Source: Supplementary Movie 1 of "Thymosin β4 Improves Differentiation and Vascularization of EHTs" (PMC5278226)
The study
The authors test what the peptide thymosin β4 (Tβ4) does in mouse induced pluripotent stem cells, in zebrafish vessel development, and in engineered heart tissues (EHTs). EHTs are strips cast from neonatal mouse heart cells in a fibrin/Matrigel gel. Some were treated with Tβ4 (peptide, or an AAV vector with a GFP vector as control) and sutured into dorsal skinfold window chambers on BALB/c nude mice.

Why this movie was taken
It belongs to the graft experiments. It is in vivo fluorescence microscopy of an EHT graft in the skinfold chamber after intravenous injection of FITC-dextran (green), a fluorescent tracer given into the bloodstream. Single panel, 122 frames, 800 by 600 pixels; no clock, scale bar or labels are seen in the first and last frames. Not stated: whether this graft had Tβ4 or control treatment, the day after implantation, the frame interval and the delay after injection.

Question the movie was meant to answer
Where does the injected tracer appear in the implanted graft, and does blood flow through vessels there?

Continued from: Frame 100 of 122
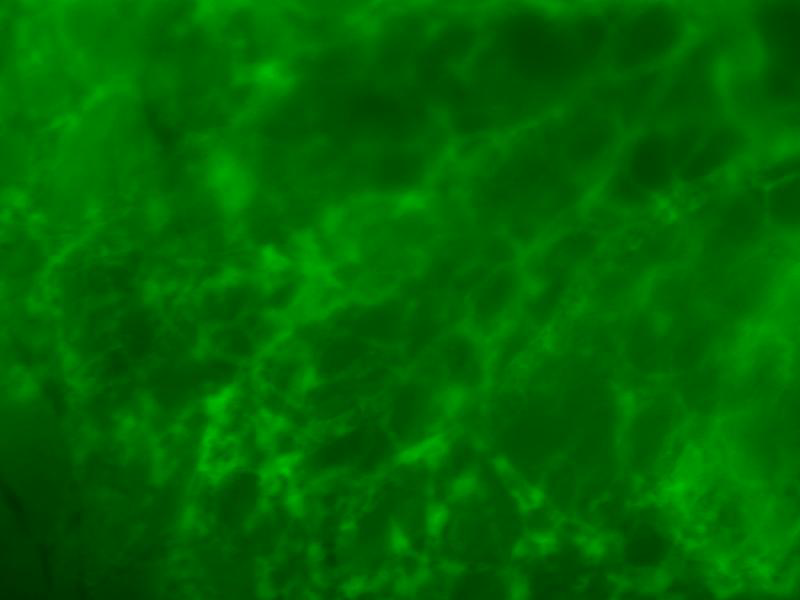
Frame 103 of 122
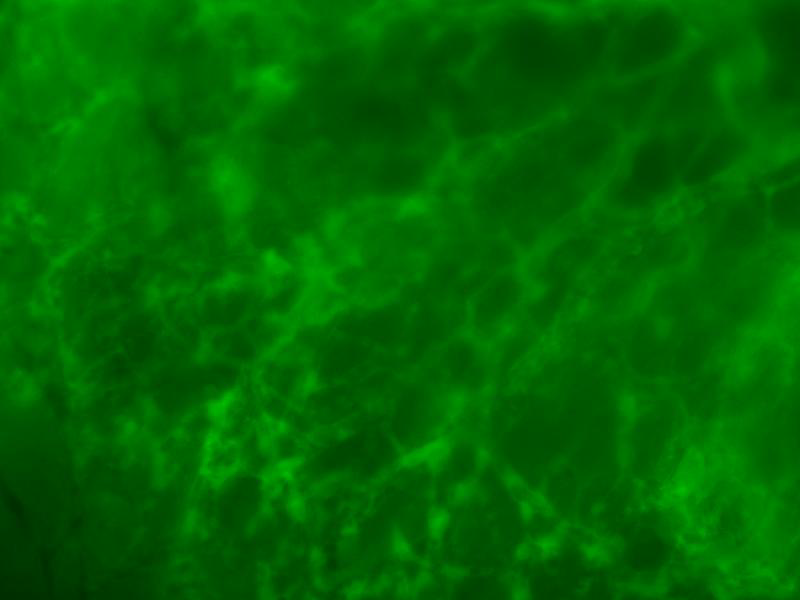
The link between the elongated patch and the lower-right fork refills from upstream. The tracer-rich plug seen at frame 100 moves down toward the fork with its sharp trailing end, and the dim stretch behind it follows. At 102 and 103 new tracer appears at the upper end of the link, so the strand again reads as continuous. The earlier break was therefore a passing column of tracer-poor blood, probably crowded with red cells, and not a vessel lost from focus.

Another plasma-rich stretch is moving down the smooth diagonal strand, bright in its upper part at 101 and near the junction by the dark island at 103. This repeats the supply route used by the earlier plugs.

Near the edge vessel, the compact bright cluster on the beaded strand opens into a looser, ring-like group by 103 as its cells shift relative to each other while drifting outward. The angular patches keep their outlines, so there is still no sign of spreading leakage.

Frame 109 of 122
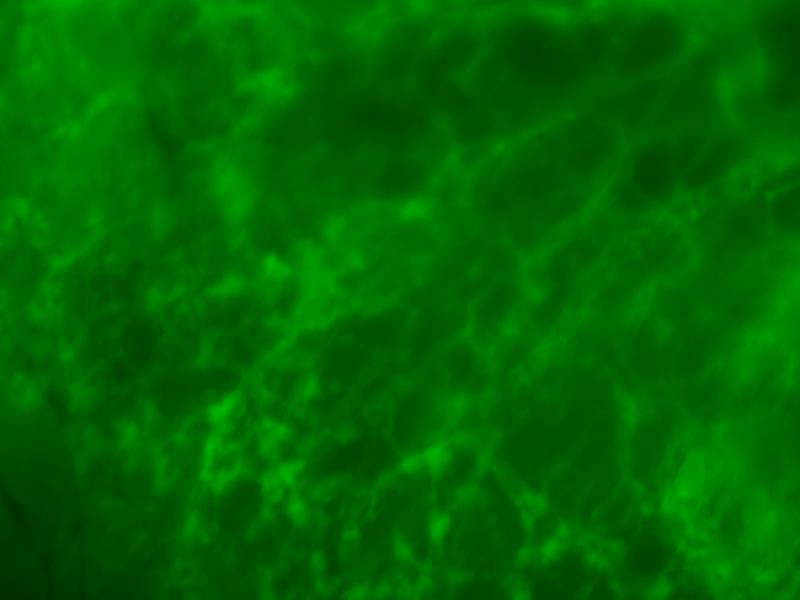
A plasma plug again divides at the junction beside the dark island, at about frames 103 to 104. Part of it enters the side arm, and the main part is halfway to the central node by 109. The strand it has left dims.

At the same time the tracer-rich plug in the link reaches the lower-right fork. As it enters the branch point between 105 and 108, the fork fills out into a clear Y with a fine side branch, so the Y is being filled by flow as well as sharpened by focus. Beads here keep moving toward the wide vessel at the lower edge, into which the strand on the far side of the large island also drains. Two streams joining a wider one is the layout of a venule.

The central loop loses its left branch and base gradually and is fragmentary by 109, when focus dips across the field, so that loss does not mean closed capillaries. Near the edge vessel, the ring-like group loosens into beads as its cells drift outward. No leak visibly spreads.

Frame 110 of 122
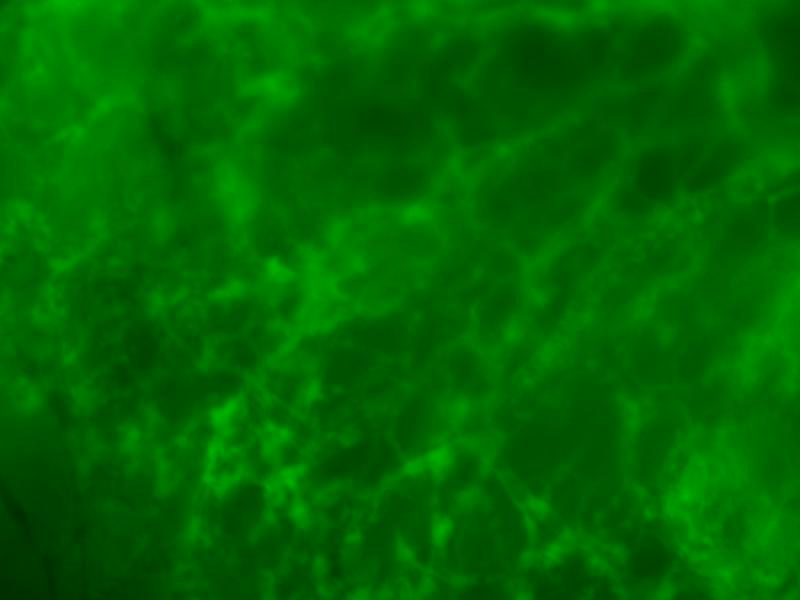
Blood moves one more small step along the same routes: beads advance toward the lower-right fork and down the far side of the large dark island, those in the strand near the edge vessel move outward, and the plasma plug in the diagonal strand is slightly nearer the central node. No patch spreads into the matrix.

Mesh, angular patches and the lower-right fork move together as the tissue slides back toward its earlier position, so the sheet is being carried by skin movement, breathing or stage drift rather than distorted locally by contracting cardiomyocytes.

Among the angular patches, hair-fine lines become a little clearer where they cross below the broad bright band as focus recovers. Several of these lines carry moving tracer and are narrow capillaries. The thin strand meeting the elongated patch persists and is also perfused, with flow toward the patch.

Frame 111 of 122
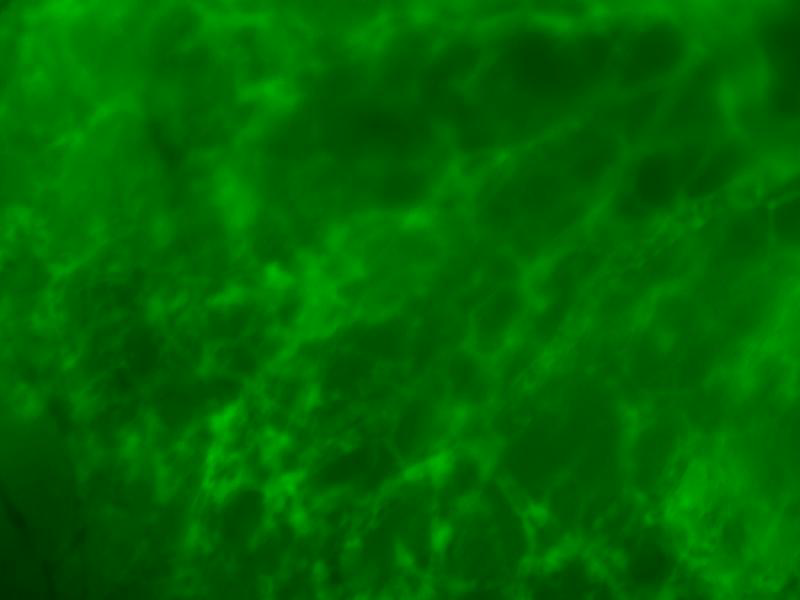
Flow holds steady over this single step: beads in the strand to the lower-right fork and along the far side of the large island each move on by the same small amount, and the plasma plug in the diagonal strand continues toward the central node. There is no spread from the angular patches.

The tissue slides back further, by more than in the previous step, and ends close to where it lay before the long displacement that began near frame 77. As it moves, the hair-fine lines below the broad bright band soften, and the central loop regains a clearer outline around its dark island. These structures lie well apart and change within one frame, so a small swing in depth explains them better than capillaries opening and closing together.

The quick return of the loop also shows that its fragmentation by frame 109 did not mean lost perfusion. Beads near the edge vessel are distinct again, as red cells separated by plasma would look, although the slide makes their own step hard to measure here.

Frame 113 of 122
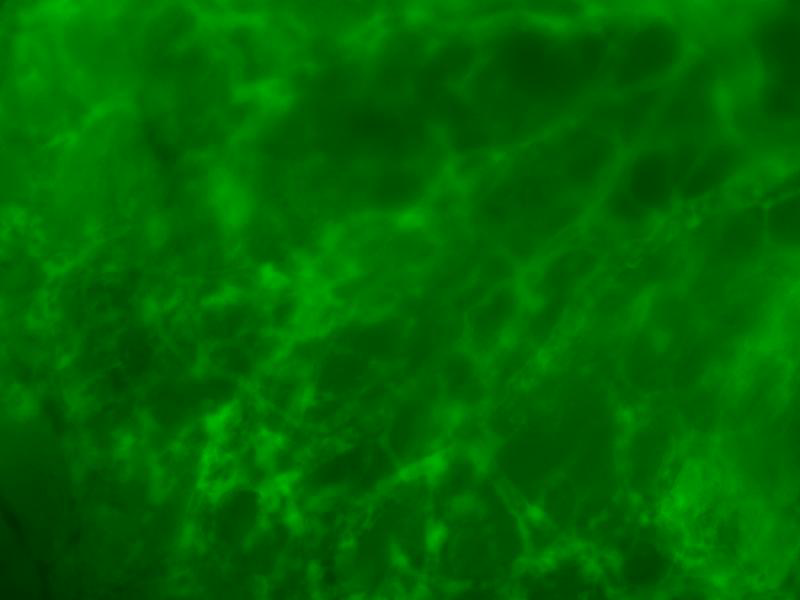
The plasma plug reaches the central node at about frame 112 and by 113 begins to divide around the loop, as the larger plug did at frames 74 and 75. The diagonal strand leading to the node looks smoother and more continuous because tracer-rich plasma is filling it from the edge-vessel side. The same branch point has now split plasma in the same way more than once, so the loop's two arms are both open.

The hair-fine lines below the broad bright band sharpen at 112 and form a crossing web by 113, as focus recovers and the sheet shifts sideways. Together with the opposite changes since frame 109, this favours a repeated tissue movement such as breathing over steady drift, although the unknown frame interval prevents a check against breathing rate.

The beads near the edge vessel soften but still move outward, so their loss of contrast does not show red cells leaving. The thin strand at the elongated patch persists, and no leak spreads.

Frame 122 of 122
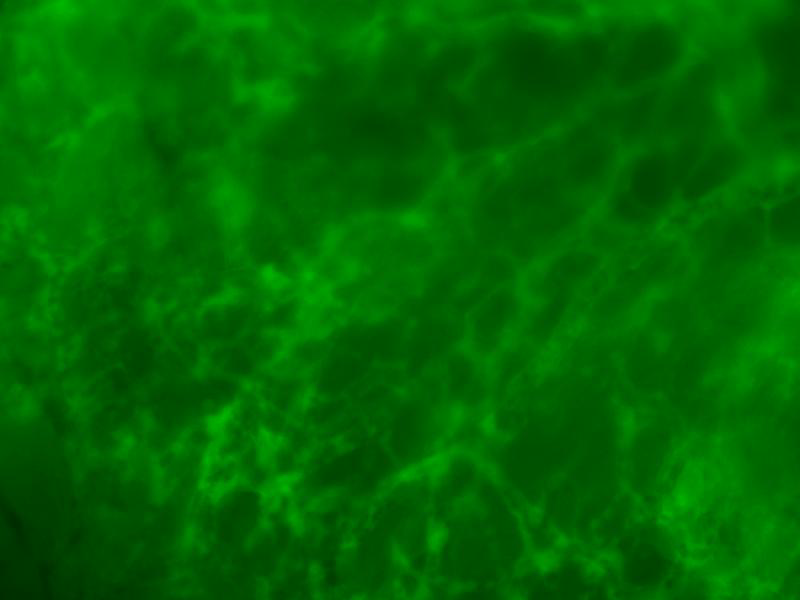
Plasma continues through both arms of the central loop: the plug divides around it at 113 to 115, gathers toward its base by about 117 and is faint beyond it by 122. This is the path taken by the earlier plugs.

The elongated patch and the lower-right fork now look like parts of one vessel. At frame 117 a dim gap still separates the patch from the strand leading to the fork; the link is partly bridged at 119, arches across by 121, and at 122 is a smooth curve between dark islands. Tracer-rich and tracer-poor blood moves along this link toward the fork throughout, so a passing run of red cells probably made the gap, with focus adding to the change. The patch is therefore a vessel segment, fed by the thin strand and draining to the fork, rather than pooled dextran or a tracer-laden cell, as I favoured at frame 58.

The movie ends with blood flowing through a branched bed: in along the smooth diagonal strand, and out through the slower beaded strand and the vessels around the large island. Dextran shows no visible spread into the islands. Whether these vessels belong to graft or host, and whether Tβ4 shaped them, cannot be told here.

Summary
Cardiomyocytes in thick tissue need a blood supply, and this movie shows blood flowing through a branched vessel bed in the field. FITC-dextran is already widespread at frame 1, so its first arrival was not filmed. It labels plasma, and moving bright stretches and dark, probably red-cell gaps then reveal the flow. Plugs of tracer-rich plasma enter beside the broad edge vessel and run down a smooth diagonal strand at about frames 31–44, 60–75, 84–93 and 99–113. The largest divides at a junction (67), splits around the central loop (74–75), rejoins at its base (76–77), crosses an arch (78–83) and leaves past the elongated patch (88–97). A beaded strand beside it carries blood the other way, about ten times more slowly, toward the field's edge. Other beads drain around the large dark island to a wider vessel at the lower edge.

Focus changes strongly at frames 16–33 and slightly later. The whole tissue also slides and returns between about 77 and 111, and rocks slightly about every three frames, probably with breathing. No leak visibly spreads.

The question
Yes, blood flows through vessels in this field. Tracer lies in a connected capillary-like mesh, in wider vessels at the right and lower edges, and in fixed angular patches and haze. Flow direction stays constant throughout, including when focus is poor: beads advance in order along vessels while tissue beside them does not, and the order is lost if frames are shuffled. Plugs that divide at branch points cannot be cells or focus changes. Hair-fine lines and the thin strand at the elongated patch are also perfused, so even narrow branches carry blood.

Speed in real units cannot be given, because there is no scale bar or frame interval. The movie also cannot show whether these vessels lie in graft or host skin, whether they formed from graft or host endothelium, or what Tβ4 did.

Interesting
1. Tracer-rich plasma arrives in separate plugs, entering roughly 18 to 29 frames apart. Red cells may be shared unevenly at branch points upstream, as in simulations where a low-flow branch receives only plasma (PMC4552763), or white cells may hold up red cells behind them. Confidence in plasma plugs is high, in either cause low. Labelled red cells and a leukocyte marker would separate these. If plugs carry few red cells, they also carry little oxygen, so a perfused vessel need not mean well-oxygenated muscle.

2. A fast, smooth feeding strand lies beside a slow, beaded strand flowing the opposite way, and drainage converges on a wider lower vessel. This looks like a feeding and a collecting side, which would mean a working circuit rather than blind sprouts. Confidence is moderate for this arrangement and low for calling them arteriole and venule. Filming the first pass of tracer and staining smooth muscle would test it.

3. The angular patches, one ringed, keep their place although blood moves around them; the elongated one is a vessel segment. The others could be pooled dextran, macrophages that took it up, or autofluorescence. Confidence in any one source is low. Imaging before injection, with CD31 and macrophage staining, would test it.

4. The mesh encloses rounded dark islands that could be muscle bundles or fat cells. If muscle, blood is reaching the cells that need oxygen; if fat, the field may be host skin. Depth stacks with troponin and lipid staining, plus a donor-specific endothelial label, would identify the tissue and the vessels' origin.

